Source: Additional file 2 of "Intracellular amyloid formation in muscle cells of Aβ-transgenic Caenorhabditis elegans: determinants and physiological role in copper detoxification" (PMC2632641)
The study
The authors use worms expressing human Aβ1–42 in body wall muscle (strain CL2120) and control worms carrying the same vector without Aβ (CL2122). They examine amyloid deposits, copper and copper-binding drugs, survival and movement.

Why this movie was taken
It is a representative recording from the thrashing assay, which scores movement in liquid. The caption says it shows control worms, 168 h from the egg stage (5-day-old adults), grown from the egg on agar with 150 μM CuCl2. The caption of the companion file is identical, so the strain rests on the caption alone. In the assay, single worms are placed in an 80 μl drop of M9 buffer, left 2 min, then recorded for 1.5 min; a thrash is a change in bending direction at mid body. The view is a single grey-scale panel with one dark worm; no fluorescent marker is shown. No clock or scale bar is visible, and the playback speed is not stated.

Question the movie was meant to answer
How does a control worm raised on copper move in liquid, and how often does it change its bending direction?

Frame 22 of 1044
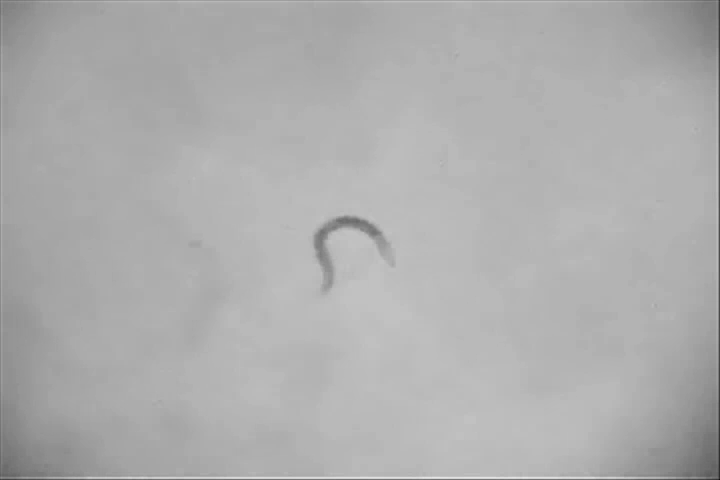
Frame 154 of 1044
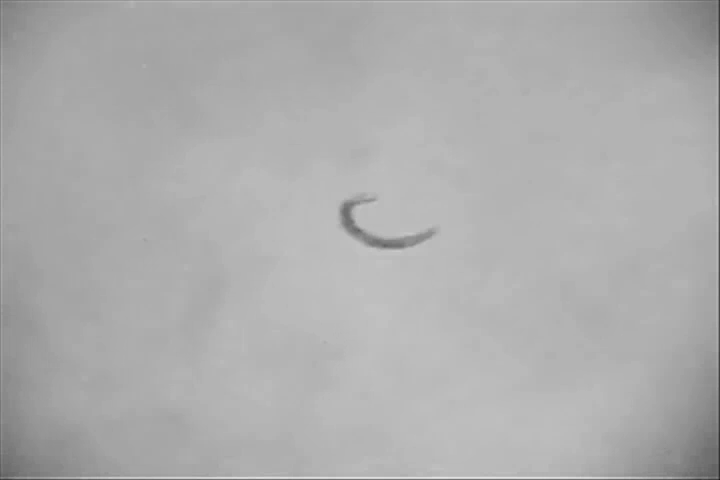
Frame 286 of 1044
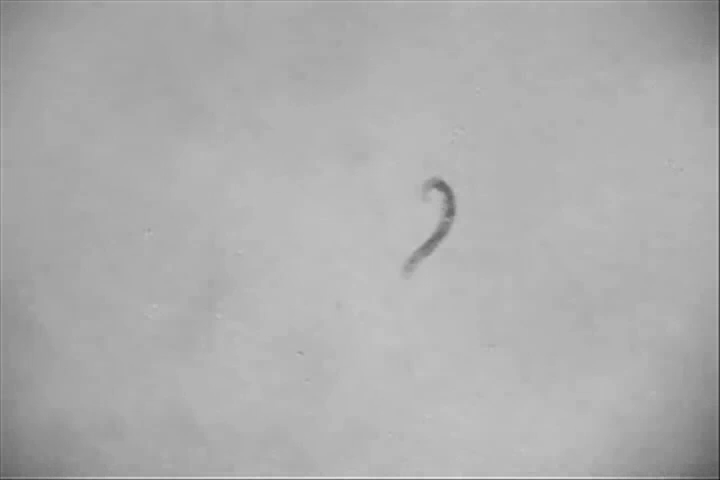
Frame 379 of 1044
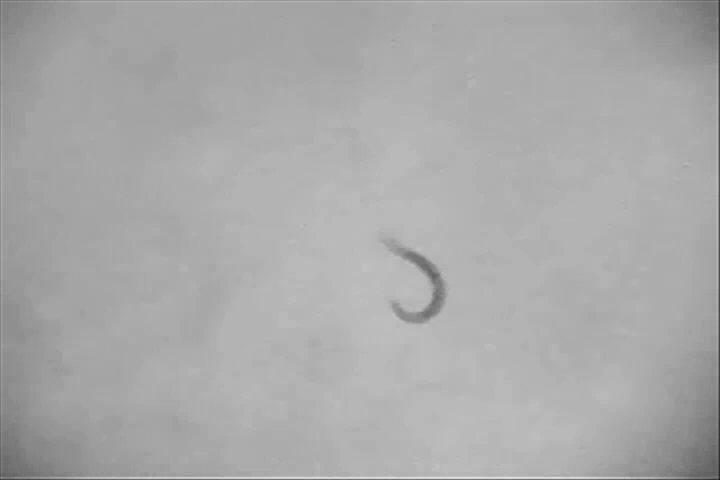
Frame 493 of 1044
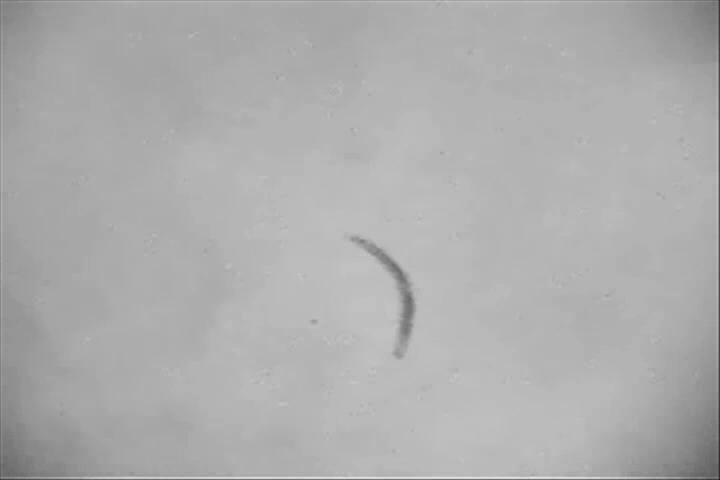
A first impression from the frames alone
Each backing bout ends in a loose ring, then a tighter coil, then a head-first exit. Seen: three times the tail-led waves close the body into a loose ring that reopens tail first. The next stroke winds up into a tighter coil (frames 90, 417, 913), and the pale head leaves it swimming forward. Established: crawling worms change heading by a reversal followed by a deep omega bend. Inference: this is a fixed motor sequence carried into liquid. The first loose ring would be an exaggerated backward stroke, and the tight coil would begin when the head joins the bend on the same side before the tail lets go. A two-ring order repeated without exception is more structured than the coiling usually scored as a defect.

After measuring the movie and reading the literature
Backing swims end in a ring, then coil
All three times this one worm swam backwards, a tail-led bend closed it into a loose ring, the next, opposite bend wound it into a tight coil, and the head then led it off forwards, which looks like the well-known reverse-and-turn manoeuvre performed in liquid.

What could not be tested comes first. The claim needs a second reversing worm, a copper-free control, a ventral marker and a test of RIM or tyramine; none is available. The one companion movie never reverses.

What is seen holds. I traced the midline, identified the head by its pale front region, and plotted bending along the body. Tail-to-head waves occur in three bouts: frames 1-75, 337-409 and 805-881. In 3 of 3, a tail-led bend closes the body into a loose ring (37-53, 383-391, 851-865), which reopens tail first while waves still run backward. The next, opposite bend winds into a tighter coil (65-101, 407-443, 883-919), and waves afterwards run forward. The coils are alike: minimum radius of gyration 15.9-16.1 px, against 21-24 px for the rings, and 36 file frames each. In coils 2 and 3 the head is seen tucking inside.

The likeliest reading is ordinary. Crawling worms change heading by reversing and then making an omega or deeper delta turn, a head-bend pulse added to the body wave (PMC5030097; PMC3614513). Swim tracking already scores reverse swimming and curls, and notes amplification towards the tail in reverse (PMC4102393). The loose ring is then a strong backward stroke and the coil is the turn. This part is inference.

Several measurements limit the claim. The ring is no deeper than the deepest forward bend, which reached 4.9 rad without closing. The interval from ring to coil varied from 44 to 56 file frames. The midline is mostly lost inside the coils, so the instant of the switch is unmeasured. In the companion movie the worm closed on itself 8 times, 8 of 8 while swimming forward, some coils being about as tight for body length. Coiling in this assay therefore does not require a reversal or a preceding ring. That worm's strain is uncertain: both captions say control, yet the text cites both files for the comparison with Aβ worms, and it beats almost twice as fast.

So the sequence is real in one worm, 3 of 3, but a fixed programme is not shown. The source paper reports thrash counts only (Figure 6 and text). What may be new is the closed tail-led ring before the coil in liquid; a 2009 paper on turning in swimming worms could not be opened and may already cover it. Copper could be exaggerating the bends. A useful next step is to ask, across many worms, whether swim-test curls divide into reversal-ending coils and forward curls.

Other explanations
1. A copper or age-related coiling defect. About 10% as the sole cause. For: copper-raised day-5 adult, slow strokes, and the companion worm coils without reversing. Against: in this movie 3 of 3 coils follow reversals. No copper-free movie exists in the paper's files, so a copper effect on bend depth is not excluded.
2. Passive closure in low-resistance fluid whenever a stroke is slow or deep. About 8% as the whole account, but plausible for the loose ring, whose depth overlaps deep forward bends. Against for the coil: head and tail bend together and wave direction changes each time.
3. Overlap, foreshortening or splicing artefact. Under 2%: frame-by-frame views and difference trace.
A separate, stronger reading, compatible with the best explanation: a fixed two-stroke programme in swimming worms generally, about 10%. For: 3 of 3, with bouts 2 and 3 starting from a nearly straight pause and showing the same three half-waves. Against: one worm, varying ring-to-coil interval, no second reversing animal.

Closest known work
Nearest opened: PMC5030097 (passages). On agar the escape response is pause, reversal, head swing, one large bend pulse, forward; omega and deeper delta turns are body wave plus head-curvature pulse. Same: order, coil, switch to a head-led wave. Differs: crawling, and no body-closing tail-led stroke before the turn in the passages read.
PMC4102393 CeleST (passages): in swimming, scores reverse swimming and curling ('O' or '6') as separate percentages and notes amplification towards the tail in reverse. Same: both parts, in liquid. Differs: their order is not linked in the passages read.
PMC3614513 (passages): touch-evoked reversals of four or more body bends usually end in a closed ventral omega turn, the head sliding along the body. Differs: crawling, evoked; reversals here are shorter.
PMC13246447 (passages): reversal-turn sequences with ordered neural activity and tyramine; crawling.
PMC10939432 (passages): swimming postures; nothing on coils found.
Not opened: Srivastava, Clark and Samuel 2009, stochastic turning of swimming C. elegans, seen only in a reference list; searches aimed at it or its topic did not return it. It may already describe this.
Left as new, at most: the closed tail-led ring as a regular stroke before the coil in liquid.

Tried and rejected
Ventral side of the main worm from mid-body pallor or left-right asymmetry: inconsistent across epochs, so coil side is only an image sign.
Centroid motion along the body to tell forward from backward: too noisy, and not in agreement with wave direction throughout; wave direction was used.
A chance value of 0.01 for three loose rings all falling in backward time: dropped as evidence, since the events were chosen after viewing and are not independent.
First segmentation of Additional file 3 after frame 951 locked onto the dark edge; redone with a margin.
Worry that smoothing hid short reversals in Additional file 3: tested on unsmoothed steps; longest backward run is 2 steps.
Side result: in Additional file 3 the 15 measurable deep bends are 13 of one sign and 2 of the other; the 2 fall where the internal left-right pattern is reversed (about 729-801), consistent with the worm rolling, so all 15 may face one anatomical side. Roll was inferred from faint texture.

